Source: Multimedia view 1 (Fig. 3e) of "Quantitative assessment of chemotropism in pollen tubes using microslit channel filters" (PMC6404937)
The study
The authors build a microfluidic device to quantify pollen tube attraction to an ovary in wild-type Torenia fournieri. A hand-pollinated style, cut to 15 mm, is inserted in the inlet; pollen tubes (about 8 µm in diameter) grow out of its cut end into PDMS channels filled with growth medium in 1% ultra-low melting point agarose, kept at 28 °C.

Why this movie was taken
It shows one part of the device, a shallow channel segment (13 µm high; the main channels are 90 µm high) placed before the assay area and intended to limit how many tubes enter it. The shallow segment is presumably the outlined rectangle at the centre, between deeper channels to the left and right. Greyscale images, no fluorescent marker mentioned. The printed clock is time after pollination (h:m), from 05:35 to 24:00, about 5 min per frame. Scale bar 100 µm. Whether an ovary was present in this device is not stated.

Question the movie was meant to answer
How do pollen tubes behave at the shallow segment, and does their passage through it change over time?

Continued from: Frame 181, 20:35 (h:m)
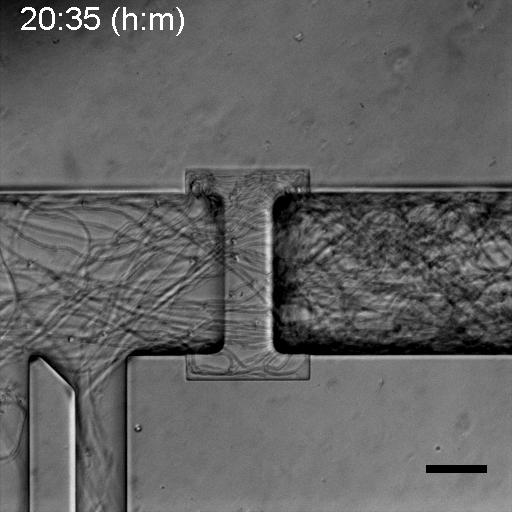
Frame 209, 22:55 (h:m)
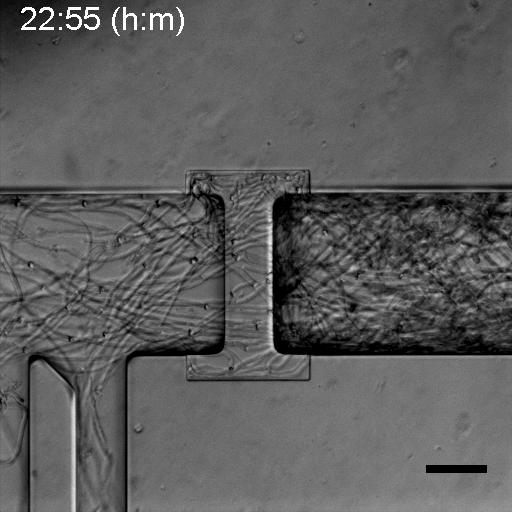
The pollen tubes have largely settled, but the lower pocket of the shallow segment fills a little more first. Between 20:40 and 21:20 further strands lie along its outer wall and in its approach-side corner, where the old loop had stood alone. They could be late entrants or shanks displaced by them; afterward the pocket holds nearly still. Beyond the exit, the main bundles, the side-channel strands and the hairpin show no clear extension, and no single tip can be followed through the gap.

Slow growth also continues locally upstream, where short oblique strands fanning from the lower half of the end wall shift between 21:00 and 22:55. Tips still adding wall, or shanks pushed by neighbours, could cause this.

Exhausted reserves and crowding probably both contribute to the slowdown. The intact outlines argue against widespread collapse, but pollen tube walls can outlast their cytoplasm, so stillness alone does not show that the cells are alive.

The dark marks on shanks return at the same places in this sharper layer, and the one across a pocket loop has become a compact dark block. Gradual growth at a fixed place in a tube fits callose plugs, though this remains unstained.

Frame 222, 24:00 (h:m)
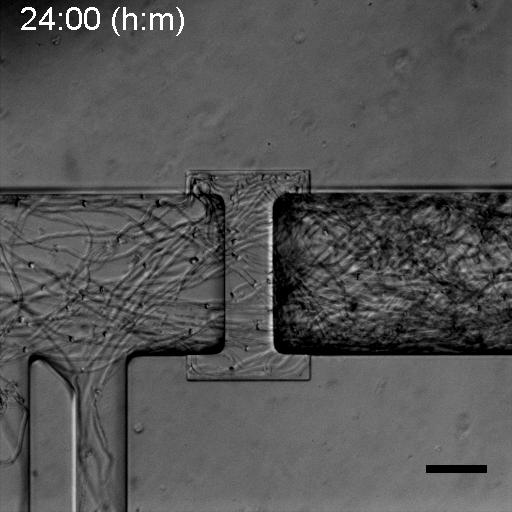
Most pollen tubes have stopped visibly extending by 24:00, but the crowd upstream of the shallow segment is not wholly static. Near the lower half of the end wall, oblique strands shift further, and farther back an arched stretch, already present at 22:55, remains distinct at 24:00 after a brief refocus at 23:50. A few tips probably still add wall there, though shanks pushed by neighbours could look similar.

In the segment, a short dark stretch appears among the lower parallel strands at the approach edge by 23:40 and persists. It could be a late tube or a displaced shank, so entry may not have ended entirely. The oblique strand in the middle of the segment keeps its old course. The pocket's strands hold, as do the main exit bundles and the hairpin.

Over the recording, the segment let many tubes through without visibly sealing, while retaining a far denser crowd upstream. New crossings became rare but were still seen late, in the lower pocket. Since late tips with room ahead grew at 0.6-1 mm/h, ageing alone cannot explain the slowdown, and crowding probably contributed alongside the low ceiling. The spread beyond the exit gives no evidence of attraction.

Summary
Pollen tubes are single cells that elongate only at the tip, where turgor and vesicle delivery add wall, so their older shanks roughly record the path taken. No tube was visible until after 07:00. Tubes then arrived through the right-hand channel, and by 07:45 one had crossed the shallow segment at 1.2 mm/h or more; others left it at 1.1-1.4 mm/h up to 09:10. Roughly a dozen or more had crossed by 10:30, while others bent along the end wall, probably because their tips were not level with the slit. From 10:45 one tip grew back upstream at 0.3-0.5 mm/h. Tubes that crossed fanned into both outlets, and at 12:25-12:50 one grew back out of the side channel. Shanks also shifted sideways in the soft agarose (08:40-08:45, 10:45-11:00). The approach channel filled with curling tubes from about 12:15. Further tubes entered the segment at about 11:50, 12:05 and 12:35, and its lower pocket at 14:05 (about 1 mm/h), 16:30 (0.6 mm/h or more) and 19:20. Tips beyond the segment still grew at 0.4-0.6 mm/h at 14:50-16:10. After about 21:20 most shanks held their courses, with small upstream shifts until 24:00. Ageing, reserve depletion and crowding could all contribute to the slowdown, but ageing alone does not fit the brisk late entrants.

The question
The movie answers this partly. Tubes cross the low gap, follow or turn at walls, loop in its corners or accumulate before it. The empty baseline (05:35), the first crossing (07:45) and the crossing crowd (10:30-12:35) show that entry is possible, and undiminished tip speed after crossing suggests that the ceiling limits which tips enter more than how fast they grow. In other work Torenia tubes also kept their speed after a 1 µm gap [PMC5431147]. The denser upstream crowd (15:25-24:00) suggests restriction. Passage changes from single pioneers to many tubes, then to occasional late entrants, although earlier tubes never visibly seal the segment. Focus shifts and overlap prevent a count of entries, and arrivals, ageing and crowding change together. Without a full-height control segment, the low ceiling's own effect cannot be isolated. The spread beyond the exit gives no evidence of attraction.

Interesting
1. Late tips can be fast where there is room: about 1 mm/h in the lower pocket at 14:05-14:10, while upstream tubes curl (12:15-18:05). Crowding could deflect and slow tips, or the fast ones could be late-germinating tubes. I am confident of the difference, not its cause. Compare sparse and dense pollinations at equal tube age while imaging tip calcium and actin.

2. Some tubes turn without an evident channel wall: one bent down about 110 µm before the end wall (14:55-15:20), and another, beyond the segment, turned where it reached an older shank (15:45-15:50). Contact with neighbours could explain both, spontaneous repolarisation the first. Confidence is moderate, because depth is unknown. Sparse labelling with three-dimensional imaging would trace the tubes and their contacts.

3. One tip beyond the island curls above the hairpin (18:35-18:50), stops, and turns granular by 19:35. It may have burst, as pollen tubes can in culture without a synergid, or degenerated. Confidence is low to moderate: no rupture was resolved. Separately, dark marks form across many shanks and persist, probably callose plugs. Aniline blue staining, a viability dye and faster imaging would test both.

